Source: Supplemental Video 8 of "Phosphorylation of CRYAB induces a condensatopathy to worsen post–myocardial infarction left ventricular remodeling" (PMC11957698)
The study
The authors ask how phosphorylation of CRYAB at serine 59 affects the protein's behaviour in cells and in heart muscle after injury. One method is the optoDroplet assay: a protein is fused to mCherry and to Cry2, a plant protein that responds to blue light, and living cells are filmed under blue light.

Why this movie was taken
It is one of a set comparing CRYAB variants and control constructs. From the order in the text, this one is full-length CRYAB with serine 59 changed to aspartate (S59D, meant to mimic phosphorylation); the file itself carries no construct label. The cells are HEK293A, about 24 h after transfection, on a confocal microscope with a 40x oil objective. Red is mCherry, so it shows where the fusion protein is; there is no other marker. A 488 nm laser activates Cry2 and a 561 nm laser images mCherry. Single panel, scale bar 20 µm. No clock is printed; the paper's stills from this assay run from 0 to 300 s of light activation, but the movie's frame interval is not stated.

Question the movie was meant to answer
Does the distribution of the red fusion protein in the cells change during blue light, and if so how?

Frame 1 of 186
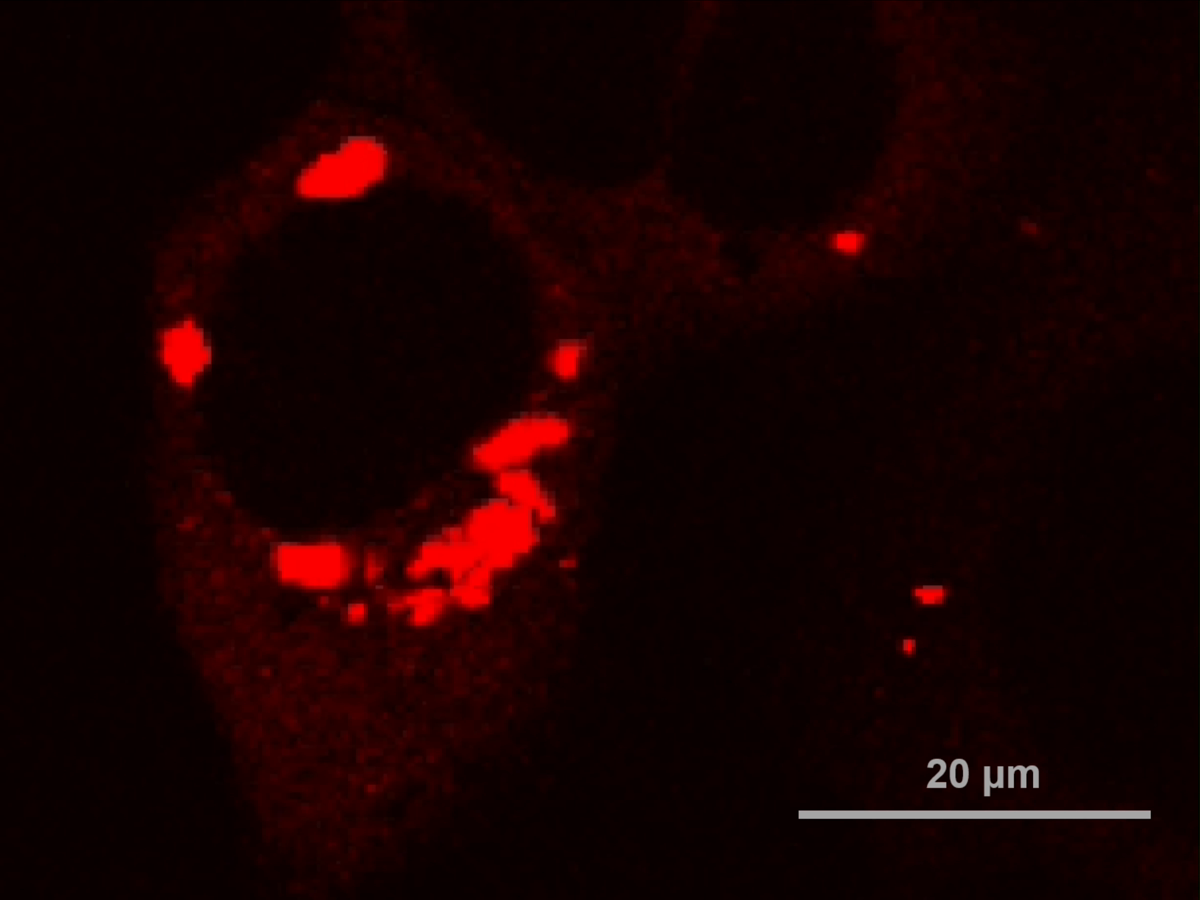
These HEK293A cells make a fusion of CRYAB, presumably the S59D phosphomimetic, with mCherry and Cry2. CRYAB is a small heat shock protein that forms dynamic, polydisperse oligomers and holds unfolding clients in a soluble state; phosphorylation at serine 59 is known to shift that oligomer equilibrium. Blue light makes Cry2 self-associate within seconds, raising the local valency of whatever it carries. The assay therefore asks whether S59D CRYAB condenses from the diffuse pool once light pushes it together, and whether the resulting bodies behave like liquid or solid.

The best-expressing cell is already heavily condensed in this first frame. Large, intensely mCherry-positive bodies ring its nucleus, most of them packed into a lobed cluster on one side, while a dim, fairly even pool remains in the cytoplasm and the nucleus largely excludes the protein. Dimmer neighbours hold only a few small puncta, so assembly probably depends on expression level. The angular, touching but unfused outlines suggest gel-like or aggregated material, and the juxtanuclear cluster could be aggresome-like, though no marker tests this. Such large bodies probably formed before imaging, although earlier light exposure cannot be excluded. Because their signal looks saturated, further recruitment would show mainly as growth, new puncta or depletion of the dim pool.

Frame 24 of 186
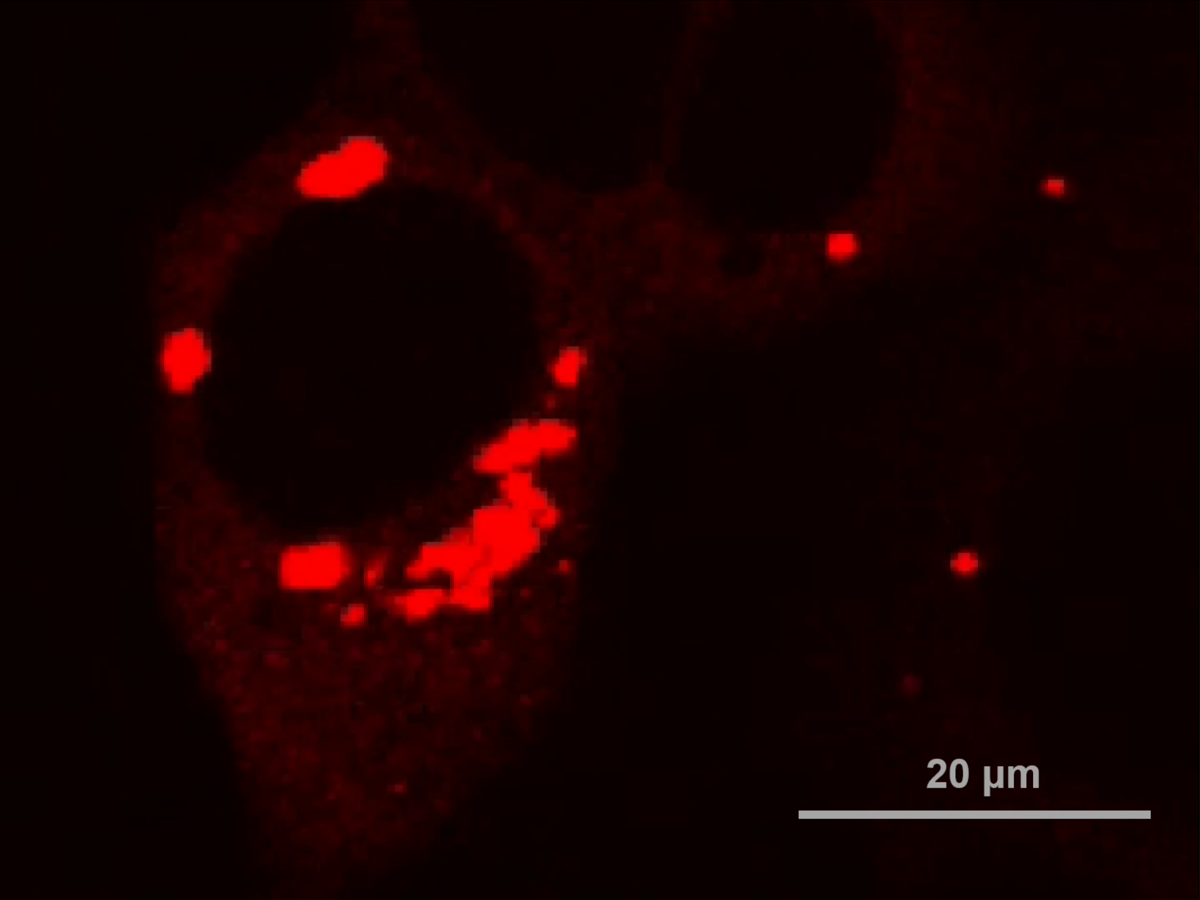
The large S59D CRYAB bodies behave as a stable, slowly rearranging assembly so far, and blue light has not set off an obvious wave of new condensation. In the bright cell, the perinuclear bodies keep their number, angular outlines and order, and touching lobes in the cluster press slightly closer but stay distinct instead of rounding into one. Liquid drops of this size would be expected to relax, so this supports a gel-like or solid interior, although saturation could hide internal exchange. The dilute cytoplasmic pool stays within about 5% of its starting level and the neighbour's does not change, so neither recruitment nor bleaching has measurably drained it.

In the dim neighbours, small puncta are mobile: two are displaced by roughly 2-3 µm, one of them brightening from barely visible while another fades. Because the opening image is held until about frame 14, all this movement falls in the later part of the interval. Drift through the focal plane could explain both intensity changes as well as light-driven recruitment or dissolution could. Small bodies probably diffuse or are carried through cytoplasm, whereas the large ones are held by crowding or cytoskeleton around the nucleus.

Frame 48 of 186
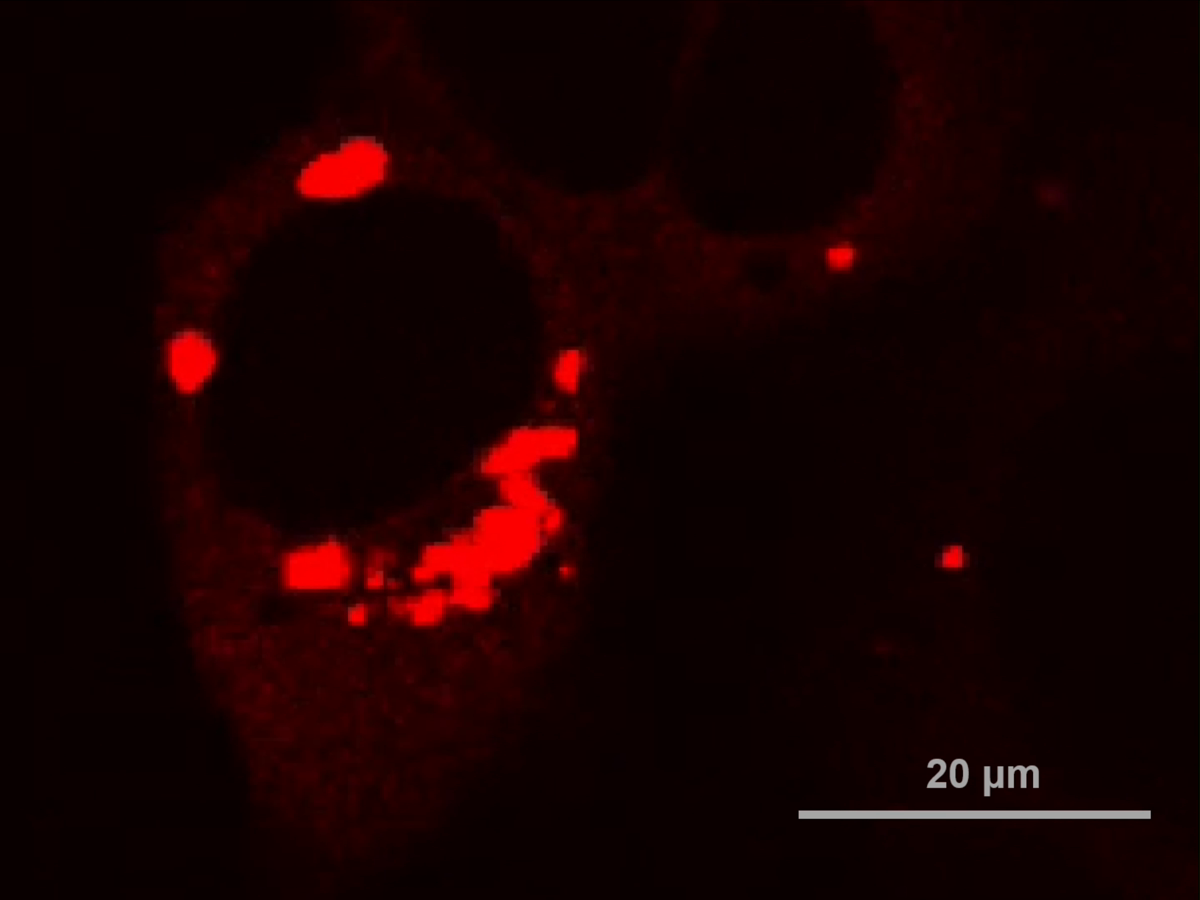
The S59D CRYAB bodies come into closer contact without reshaping, and continued blue light nucleates no evident new population. In the bright cell, the neck between the upper lobe of the cluster and the main mass fills almost to the brightness of the bodies, so the two now look continuous there. Their outlines on either side stay angular and the cluster stays lobed, so this looks like pieces pressed together more than liquid coalescence, although saturation and blur could hide a fine seam. Otherwise the perinuclear bodies make only submicron shifts. The persistent dim cytoplasmic pool shows that much protein stays soluble or in assemblies too small to resolve. Possibly this pool is below its condensation threshold even with Cry2 activated, or the pre-existing bodies have already taken up the excess.

The cell's lower flank draws inward slightly and the body nearest the opposite side of the nucleus shifts with the cytoplasm, so this looks like carriage by cell movement rather than condensate remodelling. Among the neighbours, one punctum shrinks and nearly vanishes while another persists and moves less than 1 µm. Without a compensating rise in the surrounding pool, loss of focus is as likely as dissolution.

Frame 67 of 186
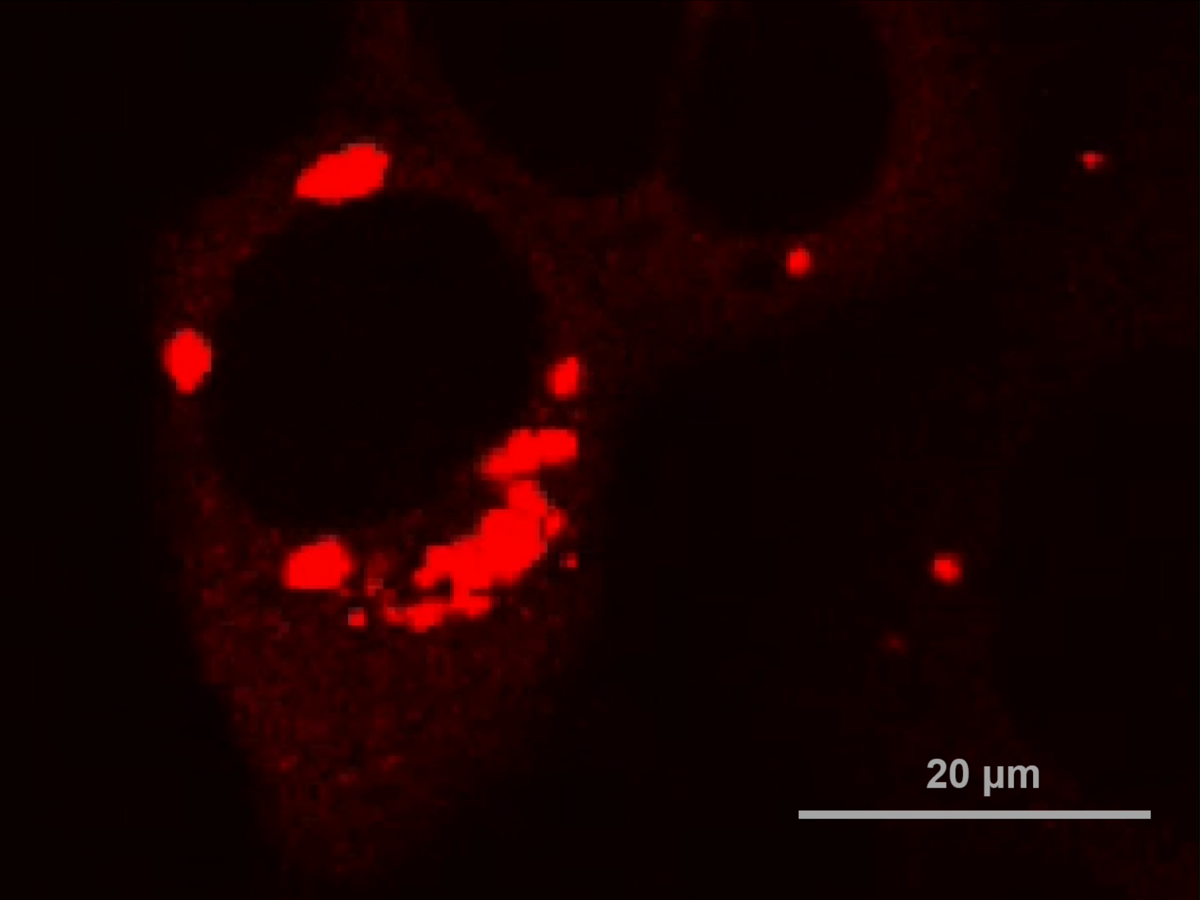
The big S59D CRYAB bodies keep their shapes, but their cluster loosens: the neck joining the upper lobe to the main mass thins late in the interval, leaving a dimmer seam about 0.6 µm wide between the brightest parts. The seam still carries more than half the bodies' displayed signal, so the pieces are not clearly separated. They keep their angular outlines and do not round up as the contact weakens, as expected if they are weakly attached solid or gel-like units. Tilting of the contact out of focus could look the same.

The dilute pool in that cell's cytoplasm looks grainier than at frame 48, with faint specks away from the nucleus, but no grainier than at the start of the film. The specks may be small light-driven assemblies beginning to form, yet they are close to the noise and need to persist.

In a neighbour, the punctum beside the nucleus barely moves, then shifts about 2 µm abruptly. That stop-and-go motion suggests transport or local cytoplasmic movement, though diffusion remains possible. The punctum that had nearly vanished probably reappears about 3 µm away after repeatedly dimming and brightening, which favours focal movement over dissolution.

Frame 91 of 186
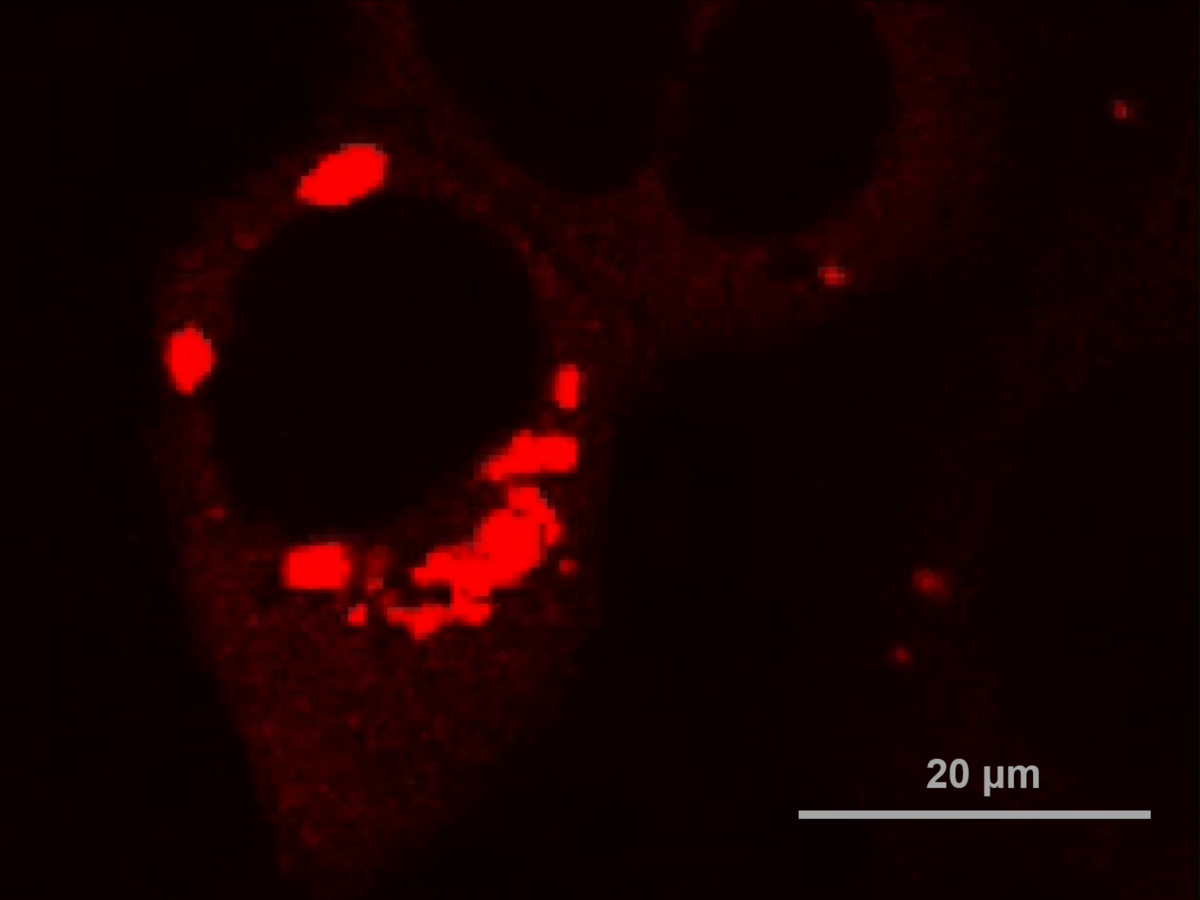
The S59D CRYAB pieces continue to part without changing character. The seam between the upper lobe and the main mass widens to roughly 0.9 µm between their brightest parts, and its signal falls to about half that of the bodies, so contact now survives only as a dim bridge, if at all. The fragments neither re-fuse nor round up. The small body above the lobe shifts by about half a micron along the nucleus and looks narrower, probably from reorientation or a slightly different optical section.

The faint specks noted earlier in this cell's lower cytoplasm did not persist. Others now appear beside the nucleus, so there is still no firm evidence of light-driven nucleation from the dilute pool.

The neighbours' small puncta remain the mobile fraction. The one beside a nucleus moves about 2 µm early, then stalls and stays dimmer. Another nearly vanishes, returns, and late on travels a few microns, consistent with intermittent transport or local cytoplasmic flow. A third dims while becoming more diffuse, as expected of a body leaving the focal plane, although partial dissolution is possible. These changes do not show a net gain or loss of condensed protein.

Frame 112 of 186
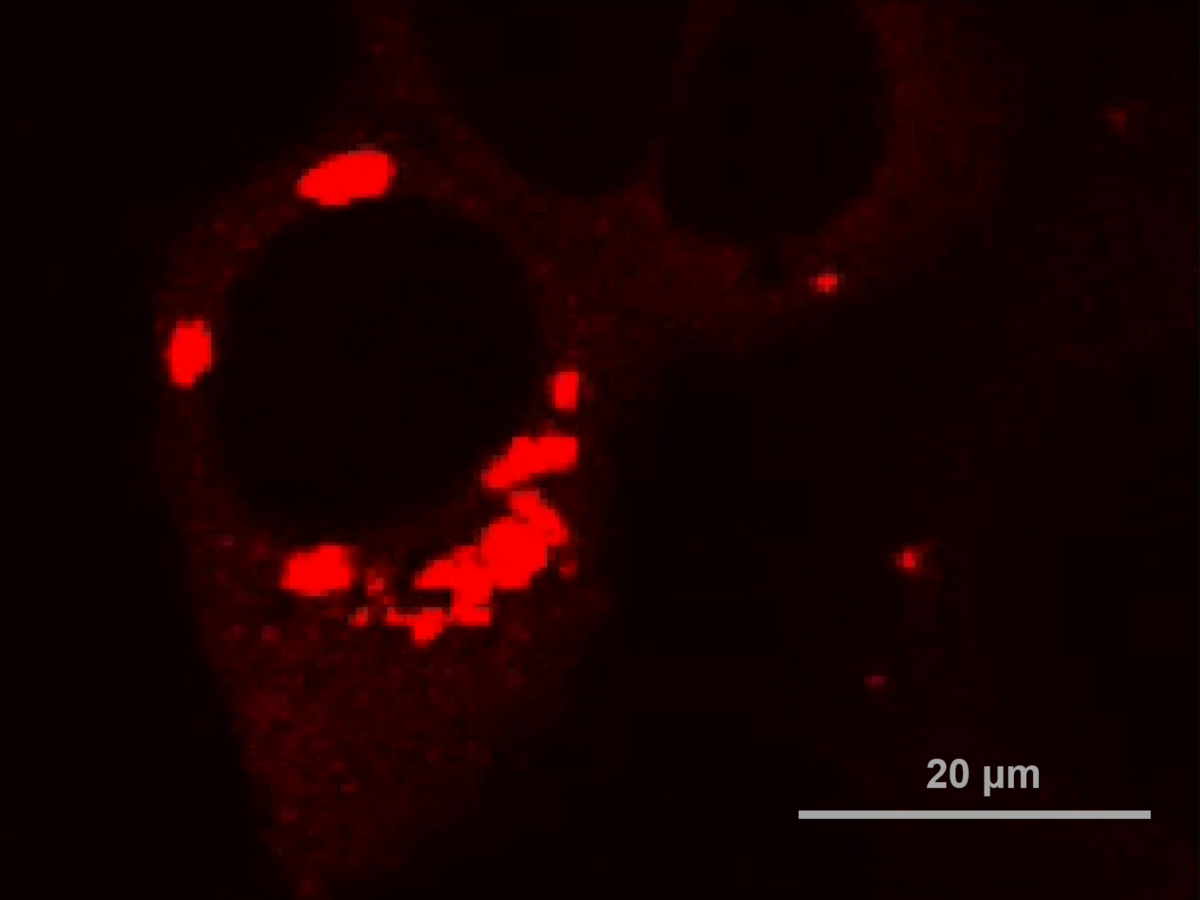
The S59D CRYAB assemblies in the bright cell remain arrested, with no sustained growth, rounding or merging under continued blue light. The upper lobe stays joined to the main mass by no more than a dim bridge, which fluctuates without filling in, as expected of material with little internal flow. The bodies around the nucleus shift or change outline by about half a micron or less, so passive movement or slight tilting explains this better than remodelling. The dilute pool persists, and the faint specks beside the nucleus were again transient, so nucleation from that pool remains unsupported.

Small puncta in the neighbours still move. One roughly doubles in brightness for a few frames, then dims while drifting nearly 2 µm, and is brightening again by the end. Another fades out and probably reappears about 2 µm from its starting point. Because intensity falls and recovers within a few frames, movement through the focal plane is likelier than dissolution and reassembly. The outermost punctum brightens, then stays dim, which leaves loss of focus or partial dissolution open.

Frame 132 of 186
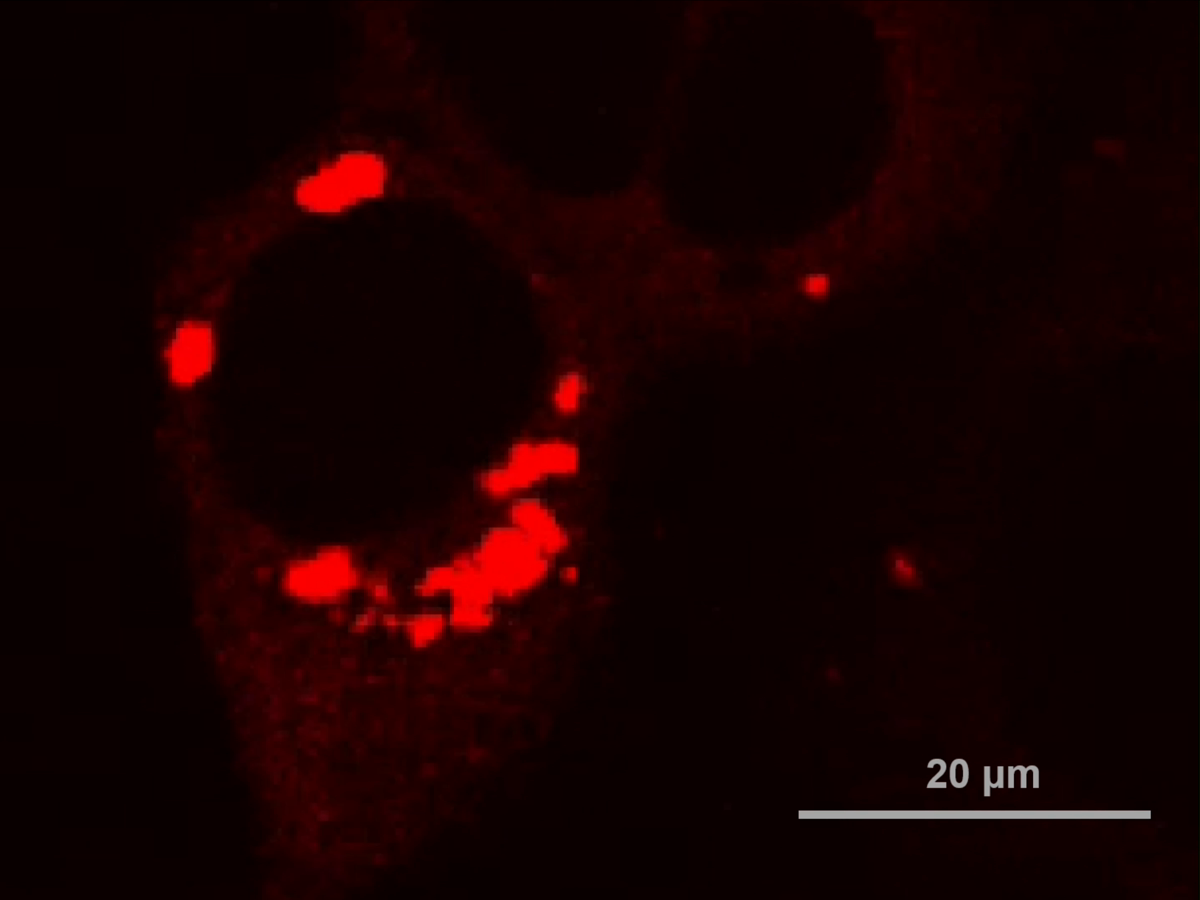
The S59D CRYAB bodies still behave as separate, firm pieces that are carried and turned without flowing together. Above the nucleus, the elongated body gradually tilts and shifts by somewhat under half a micron. It keeps a bilobed outline instead of relaxing into a sphere, although optical sectioning could account for part of the shape change. Most of the separate bodies along the opposite side move the same way by about 0.3-0.4 µm, and the nucleus itself shifts by a similar amount, which supports carriage with the nucleus and cytoplasm. The upper piece of the main mass also becomes more clearly notched, and the seam below the upper lobe widens to about 1 µm between the brightest parts, so the lobe now looks detached. This is consistent with weak contacts between gel-like units. The dilute pool persists, with no lasting new bodies.

In the neighbours, one punctum wanders more than 1 µm and partly returns, while another flickers and shifts roughly 2 µm or more. The outermost punctum recovers brightness midway, then dims and jumps about 1.5 µm. That recovery makes focal movement likelier than the partial dissolution left open earlier.

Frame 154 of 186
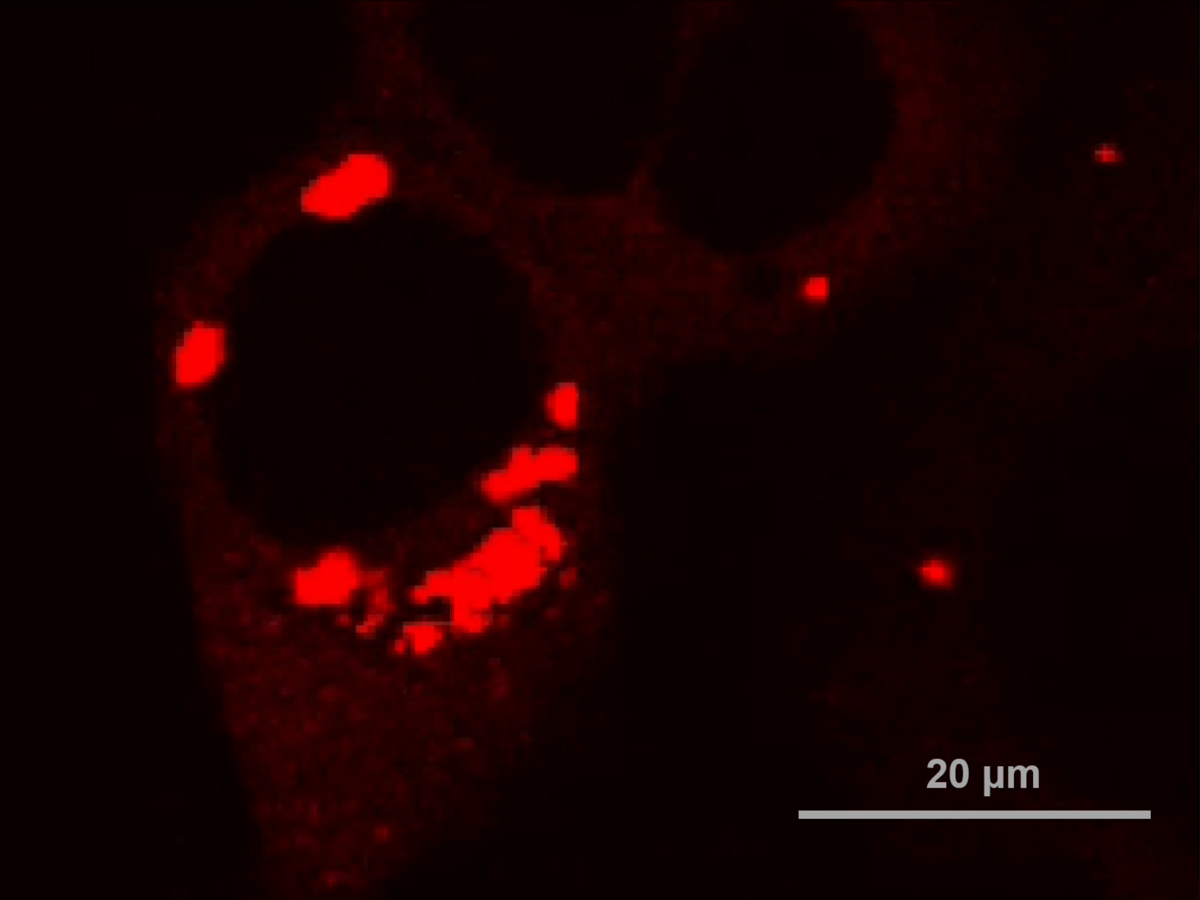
The S59D CRYAB bodies remain firm, separate units while the cell carries them. The small body above the upper lobe slides about 0.6 µm along the edge of the nucleus toward that lobe without touching it. The body on the opposite flank moves inward by about 0.5 µm only in the last few frames, when the nucleus also looks slightly narrower between them. The two bodies therefore do not simply converge, and nuclear or cytoplasmic reshaping fits better than attraction between condensates. The upper lobe stays detached. Fragments at the lower edge of the main mass look more broken up at the end, but focus could explain this. One speck in the lower cytoplasm stays within about 0.3 µm over the last few images. It stands out above the transient ones, but a single speck does not establish nucleation.

In the neighbours, one punctum brightens, then moves about 2 µm within the middle of the interval and stays bright. Light-driven recruitment could do this, but so could movement into better focus. A fainter punctum nearby wanders, brightens and fades without contacting it, so fusion is not the cause. The outermost punctum dims and recovers, while the one beside a nucleus barely moves, perhaps tethered or confined.

